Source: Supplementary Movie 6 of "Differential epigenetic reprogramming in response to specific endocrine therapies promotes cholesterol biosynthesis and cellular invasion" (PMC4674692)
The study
The authors use MCF7 human breast cancer cells and lines derived from them by long exposure to different endocrine therapies, and compare their gene regulation and their behaviour in culture. LTED cells are MCF7 cells kept long term without oestrogen, a model of aromatase inhibitor resistance.

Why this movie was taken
It belongs to a set of LTED movies with mock, ethanol, lovastatin (HMGCR inhibitor) or terbinafine (SQLE inhibitor) treatment. This one is captioned ethanol, presumably the solvent control, though the paper does not say so. Cells were grown for 5 days in hanging drops to form a 3D body (organoid), then embedded in a Matrigel drop and covered with medium. Single panel, greyscale transmitted light, apparently no fluorescent marker. Frame interval, total duration and scale are not given for the movie; the related measurements compare organoid area at day 0 and day 2. The file was matched by caption and file order; no label in the frames confirms the treatment.

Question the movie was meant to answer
How do the organoid and the cells at its edge behave in Matrigel over time under ethanol treatment?

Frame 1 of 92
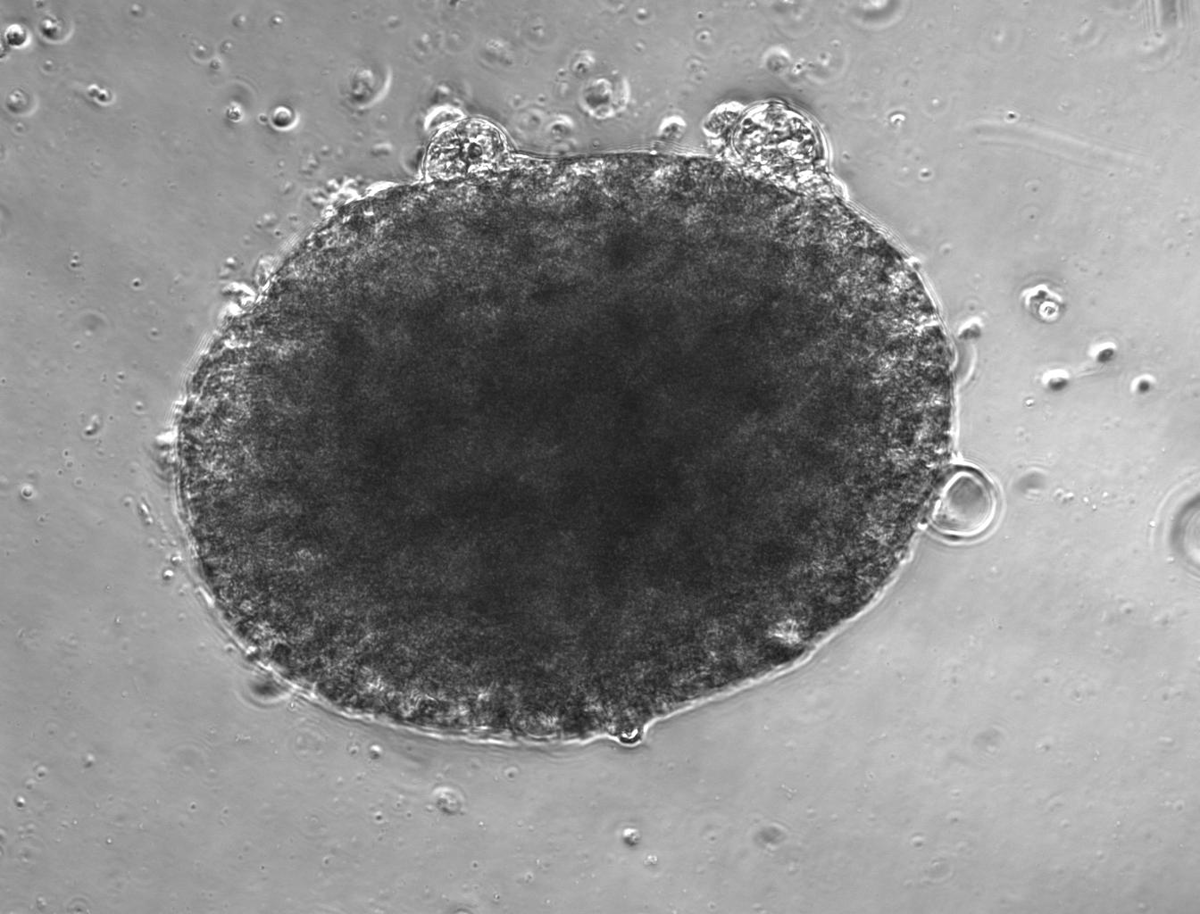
LTED cells, MCF7 descendants that have adapted to growth without oestrogen, have built a single compact organoid during five days in a hanging drop. MCF7-type cells normally hold together through E-cadherin junctions tied to cortical actin, and contractile tension at the surface rounds the aggregate up. Matrigel now gives the outer cells laminin and collagen IV to grip through integrins, so each edge cell can either stay with its neighbours or spread and pull outward. The related lovastatin and terbinafine movies block cholesterol synthesis at HMGCR and SQLE; this one, presumably the solvent control, should show what edge cells do with that pathway intact.

At the start, cohesion dominates: the organoid is a smooth oval with a sharp, continuous border, and no cells extend protrusions or strands into the gel. Two small, rounded cell clusters sit on one long side, probably loosely incorporated aggregates or local outgrowths, and a clear, thin-walled sphere at one end could be a large bleb or a fluid-filled vesicle. Small round bodies nearby are probably shed or dying cells and fragments. The core is opaque because many cell layers block the light, so its darkness alone cannot show whether the inner cells are hypoxic or necrotic.

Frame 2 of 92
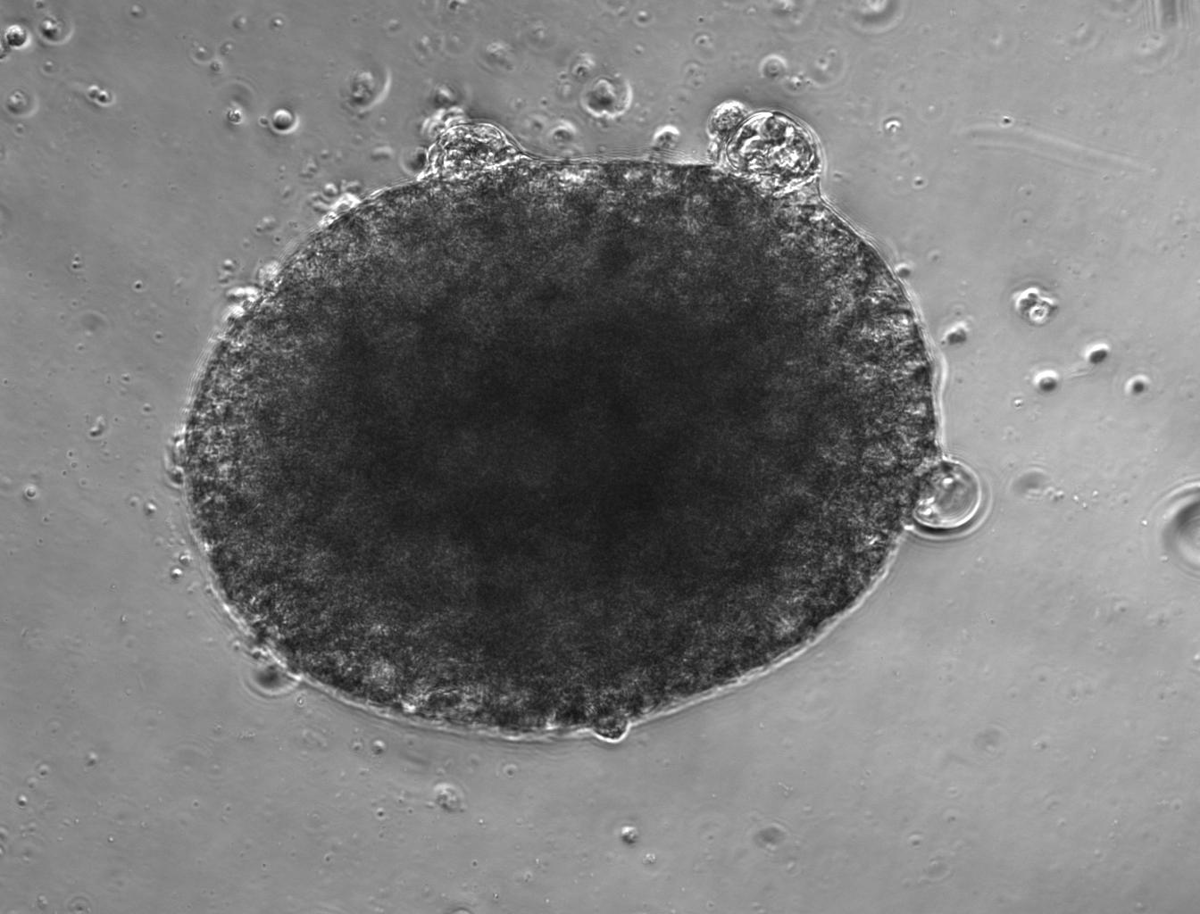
The organoid is compacting: its outline draws in, mainly along the long axis, which loses 3-4% while the short axis hardly changes. That costs roughly 3-5% of its projected area while the border stays smooth and continuous. Actomyosin tension, transmitted between surface cells through E-cadherin junctions, probably drives this. Loss of fluid from between the cells would also shrink it, and nothing here separates the two.

The surrounding gel seems to be pulled along. Small bodies on opposite flanks shift toward the organoid, those close by more than most distant ones, and less than the organoid edge itself. That pattern suggests the surface is already mechanically coupled to Matrigel, perhaps through integrins, although gel settling after embedding could contribute.

The two clusters and the clear sphere move in with the border, so they are attached. The sphere now shows granular material at its base, perhaps cytoplasm or a cell remnant, or simply a change of focus. No edge cell has yet extended into the gel.

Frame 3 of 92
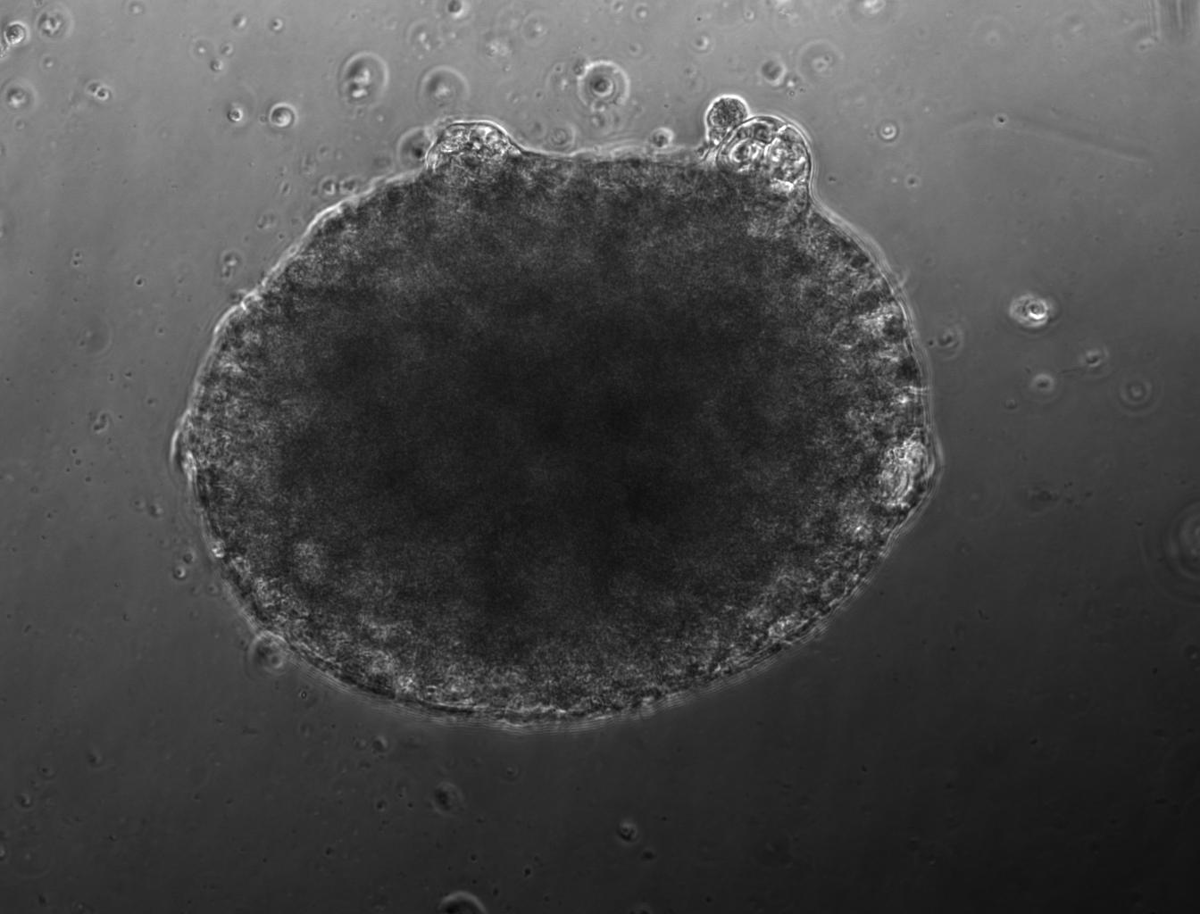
The organoid's surface is being smoothed while the whole body keeps compacting by another few percent, a figure that is hard to pin down across this change in focal plane. The clear sphere no longer protrudes. A granular patch now lies just inside the rim at the same spot, under a slight bulge, and a tiny blister on the lower side is gone as well. Loss of focus alone would not move that contour inward. The sphere was probably a fluid-filled blister that deflated or burst and was drawn into the surface. It was wider than the cells in the nearby clusters, which argues against an ordinary single-cell bleb. A cell pulled back into the rim remains possible.

Both clusters stay attached, with individual rounded cells now distinct in the larger one, so they are cellular and are not yet absorbed. Bodies in the gel beside the former sphere shift slightly inward, weakly supporting continued traction. No edge cell invades.

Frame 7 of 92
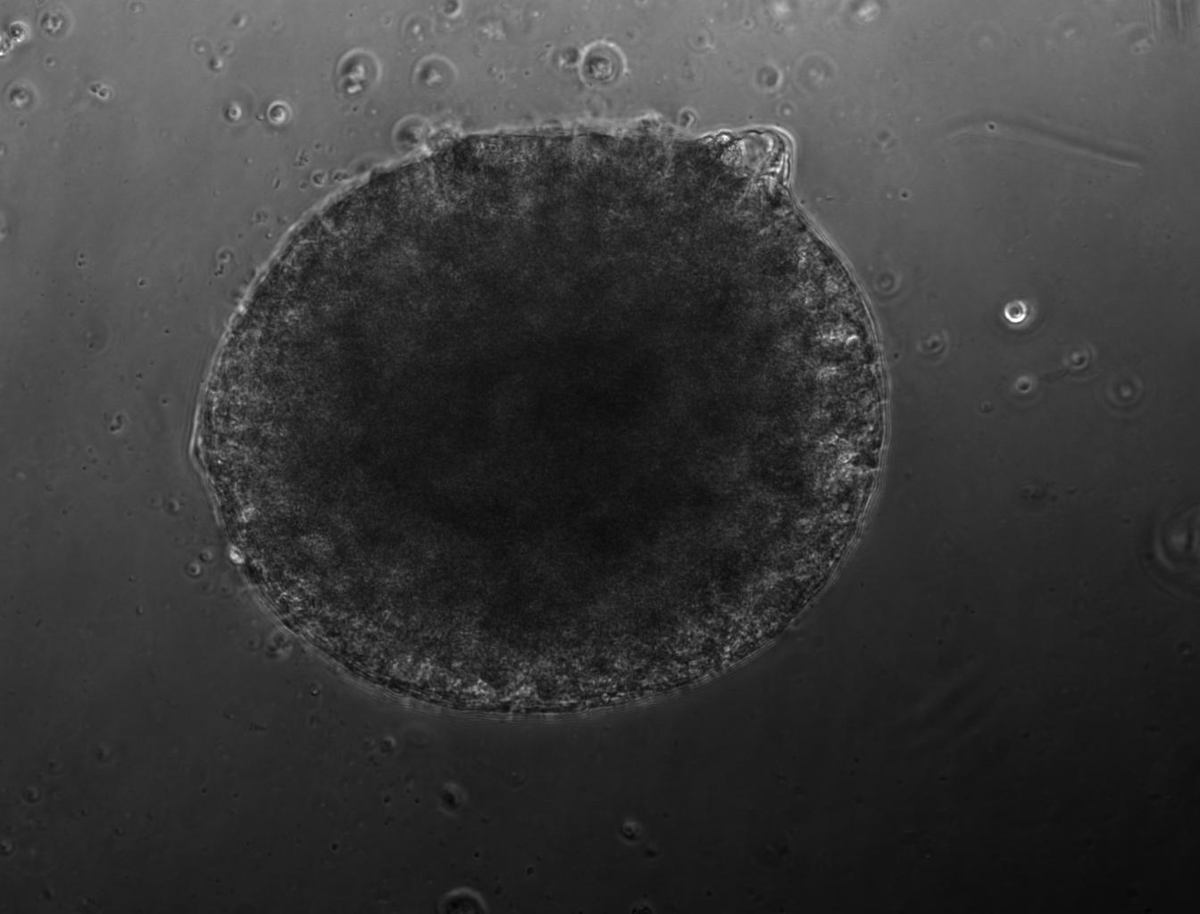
The organoid is rounding up by contracting along its length, behaving like a cohesive tissue that minimises its free surface. Its long axis shortens by about 7-8%, fastest at first, while the short axis barely changes and the dip between the clusters fills in. Projected area falls by roughly 8-10%, so compaction still dominates, with some redistribution of tissue where the dip fills, probably by surface tension and cell rearrangement.

Both clusters are being incorporated. The small ball merges with its larger neighbour, and the other cluster flattens until it is flush with the border. The remaining knob loses its distinct cell outlines and shows a clear space beneath a smooth cap. This may be trapped fluid, a forming lumen or a large bleb.

Nearby gel bodies move inward at the contracting ends but outward beside the rising flank. This favours gel coupled to or displaced by the organoid over uniform settling. No edge cell invades.

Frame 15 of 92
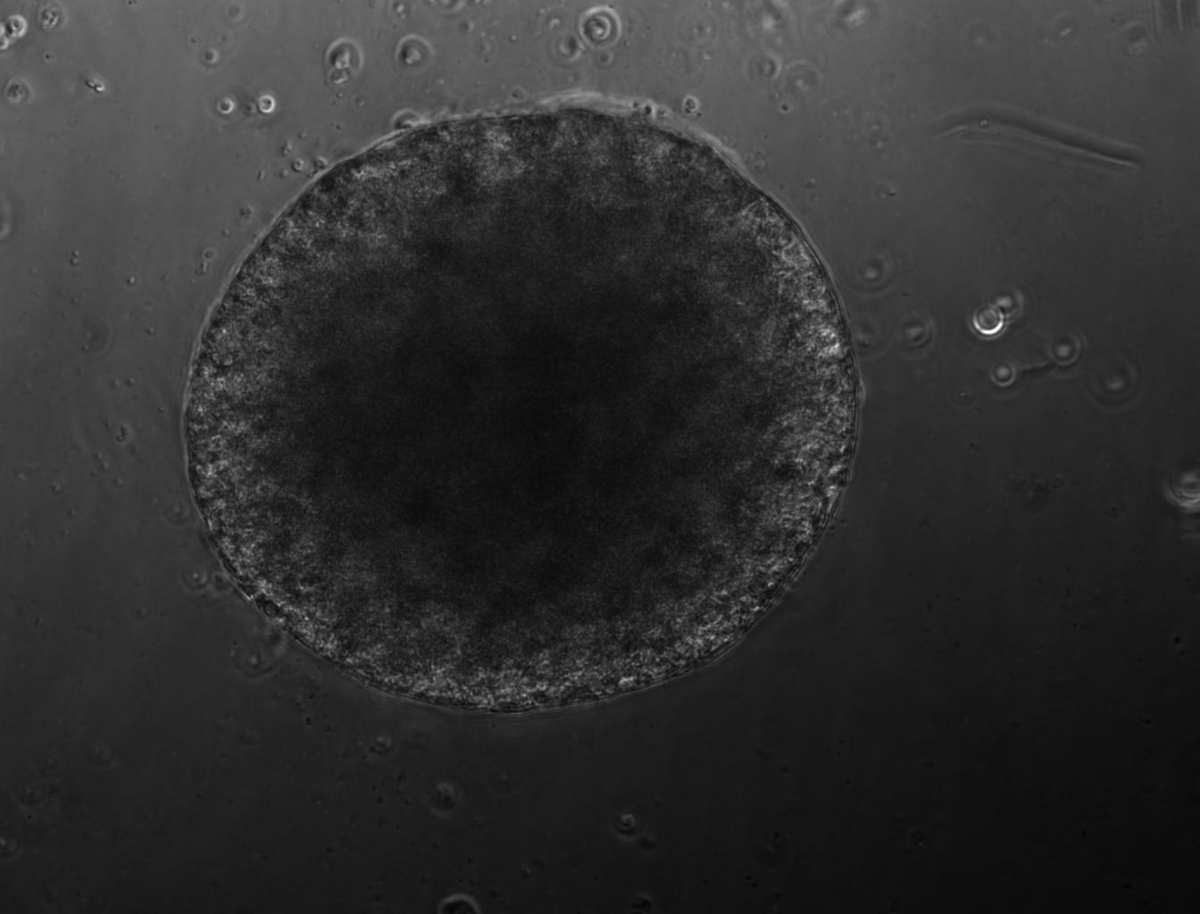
The organoid continues to round up, now by redistributing tissue rather than shrinking. The long axis loses about 2% while the short axis gains about as much, so projected area barely changes. This fits a cohesive tissue relaxing under surface tension, with little net compaction or growth.

The last knob disappears abruptly early in the interval, leaving a smooth shoulder. That speed favours collapse of a fluid-filled cap, with any cells beneath drawn into the surface, over a stable lumen. A thin translucent layer then appears along the neighbouring border, changing position and thickness. It may be a shallow surface blister or flattened edge cells shifting over the organoid; no junctions or nuclei resolve to settle this.

Gel bodies still move inward beside the retracting end, consistent with coupling. However, some beyond the rising flank move outward farther than the organoid edge, so gel drift probably contributes more than earlier notes implied. No strands or single cells invade.

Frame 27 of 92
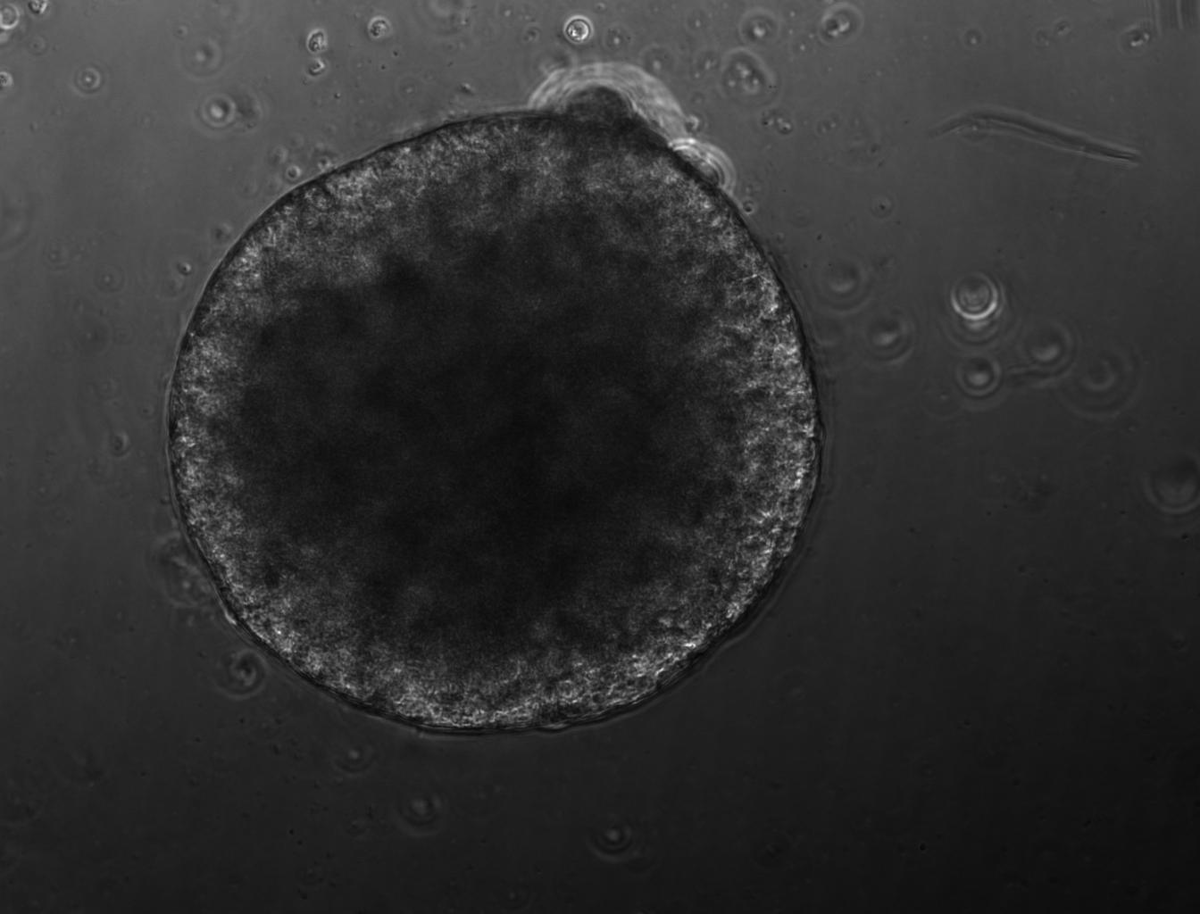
The organoid completes most of its rounding early in this interval, then its surface gives way locally. The long axis shortens about 4% while the short axis gains 2-3%, so the main body's area changes little. Surface tension has nearly run out of elongation to relax.

On the shoulder where the knob collapsed, the translucent layer rises into two small domes, partly subsides, then swells into a large dome beside a smaller one. A dark, probably cellular, mound now projects into the large dome. The up-and-down swelling favours a fluid-filled blister over cells merely flattening on the surface. Pressure from the contracting tissue may push fluid and cells through a weak site, but cell extrusion or local outgrowth remains possible; blurring hides individual cells.

Elsewhere the border stays continuous, with no invading strands. As the opposite flank recedes, nearby gel bodies follow about twice as far as distant ones and a far fibre barely moves, strengthening the case for gel coupling over uniform drift.

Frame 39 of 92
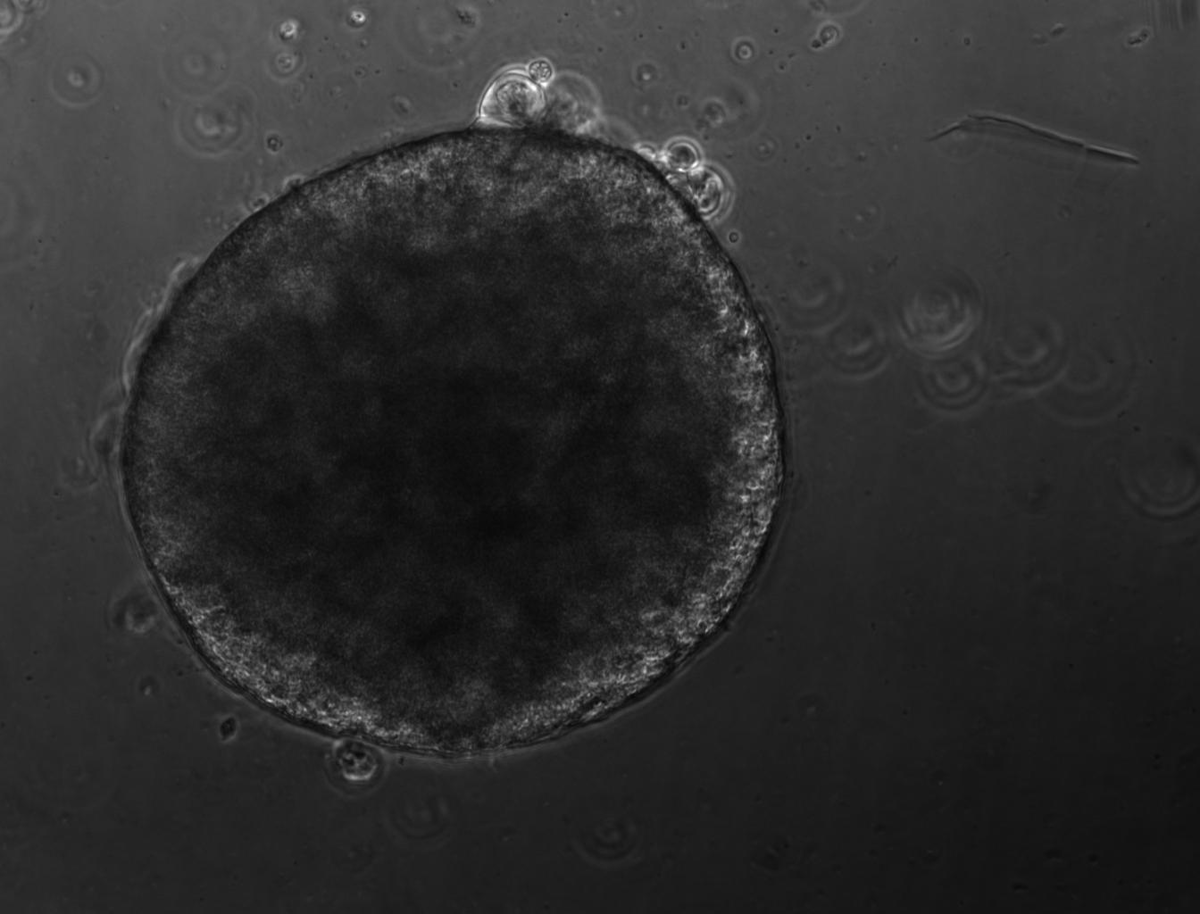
The organoid is now being displaced through the gel as a unit. Its centre shifts by about 6% of a diameter, away from the blistered shoulder, while projected area stays within a few percent. The far fibre holds still, so this is not stage drift. Gel bodies behind the trailing flank follow it, nearest ones most, extending the evidence for coupling; uneven integrin traction or local gel relaxation could each drive the movement.

On the shoulder, the large dome breaks up into smaller compartments and its dark mound no longer projects. Rounded, granular, cell-sized bodies become distinct within thin envelopes, so the earlier fluid-blister reading was too simple: cells or cell remnants are involved. Extruded, blebbing or dying cells are likely, though sharper focus also helps reveal them.

A thin translucent fringe appears late on the leading flank, perhaps a shallow blister or edge cells starting to spread. A granular round body now touches the lower rim, but the advancing edge may simply have reached it. No strands invade.

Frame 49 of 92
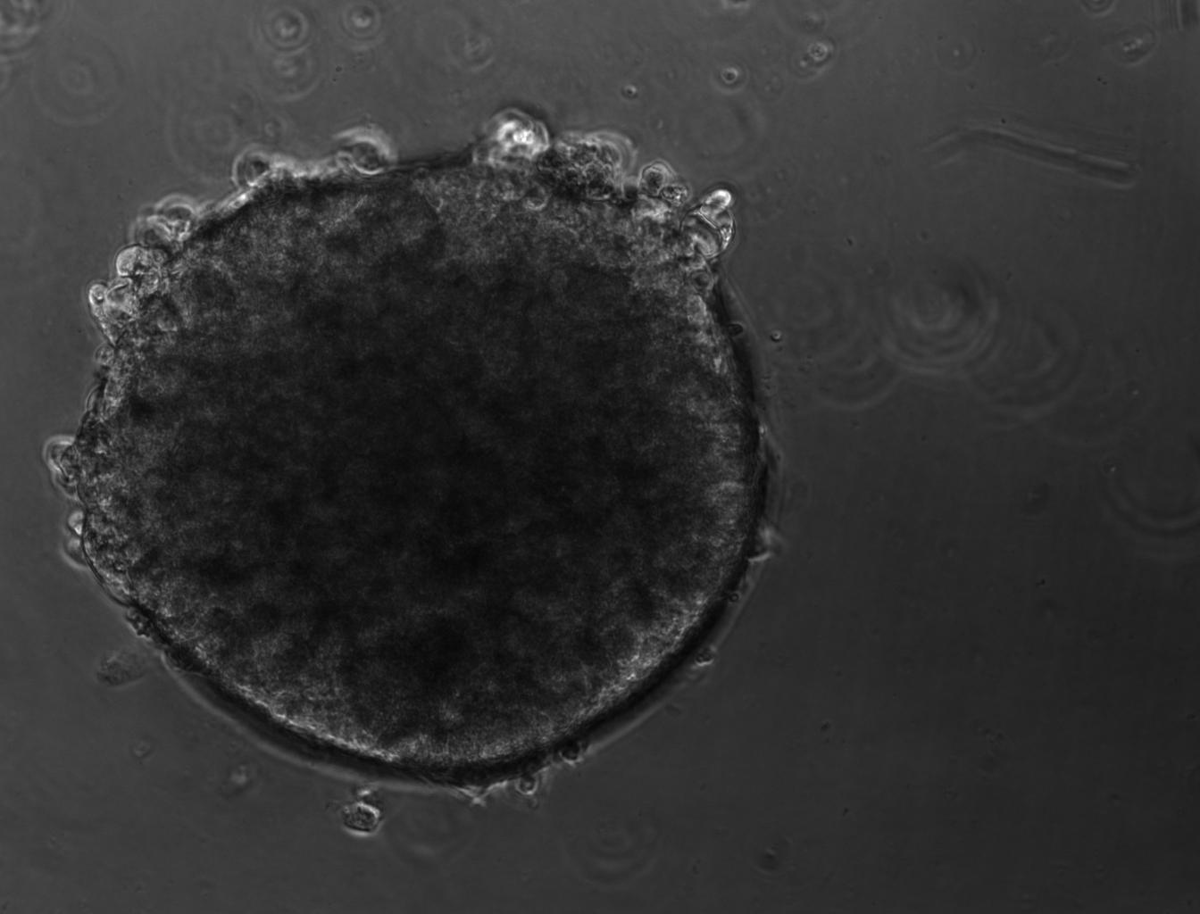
The organoid's surface is losing its smooth, cohesive layer along the blistered shoulder and, most of all, the leading flank. There, the thin fringe grows steadily into a broken row of rounded, cell-sized bodies and clear blebs. The sharp focal shift late in the interval helps resolve them, but the fringe was already thickening before it. Edge cells are probably rounding and blebbing as local E-cadherin contacts or cortical support weaken; extrusion, death and early blebby migration all fit.

The dome on the shoulder shrinks into a compact, bright, granular body, as if its envelope collapsed around a cell. In the neighbouring cluster, one blunt finger extends, either a bleb or an elongating cell. Opposite, the rim stays continuous, with only tiny bumps.

The organoid shifts about another 5-6% of a diameter through the gel. A gel body beyond the opposite flank stays within about half a percent, so this is not general drift; the far fibre moves roughly 2%, about half of it in the one refocusing step. The body noted at the lower rim now sits clear of it, so that contact was not lasting adhesion. No multicellular strand invades.

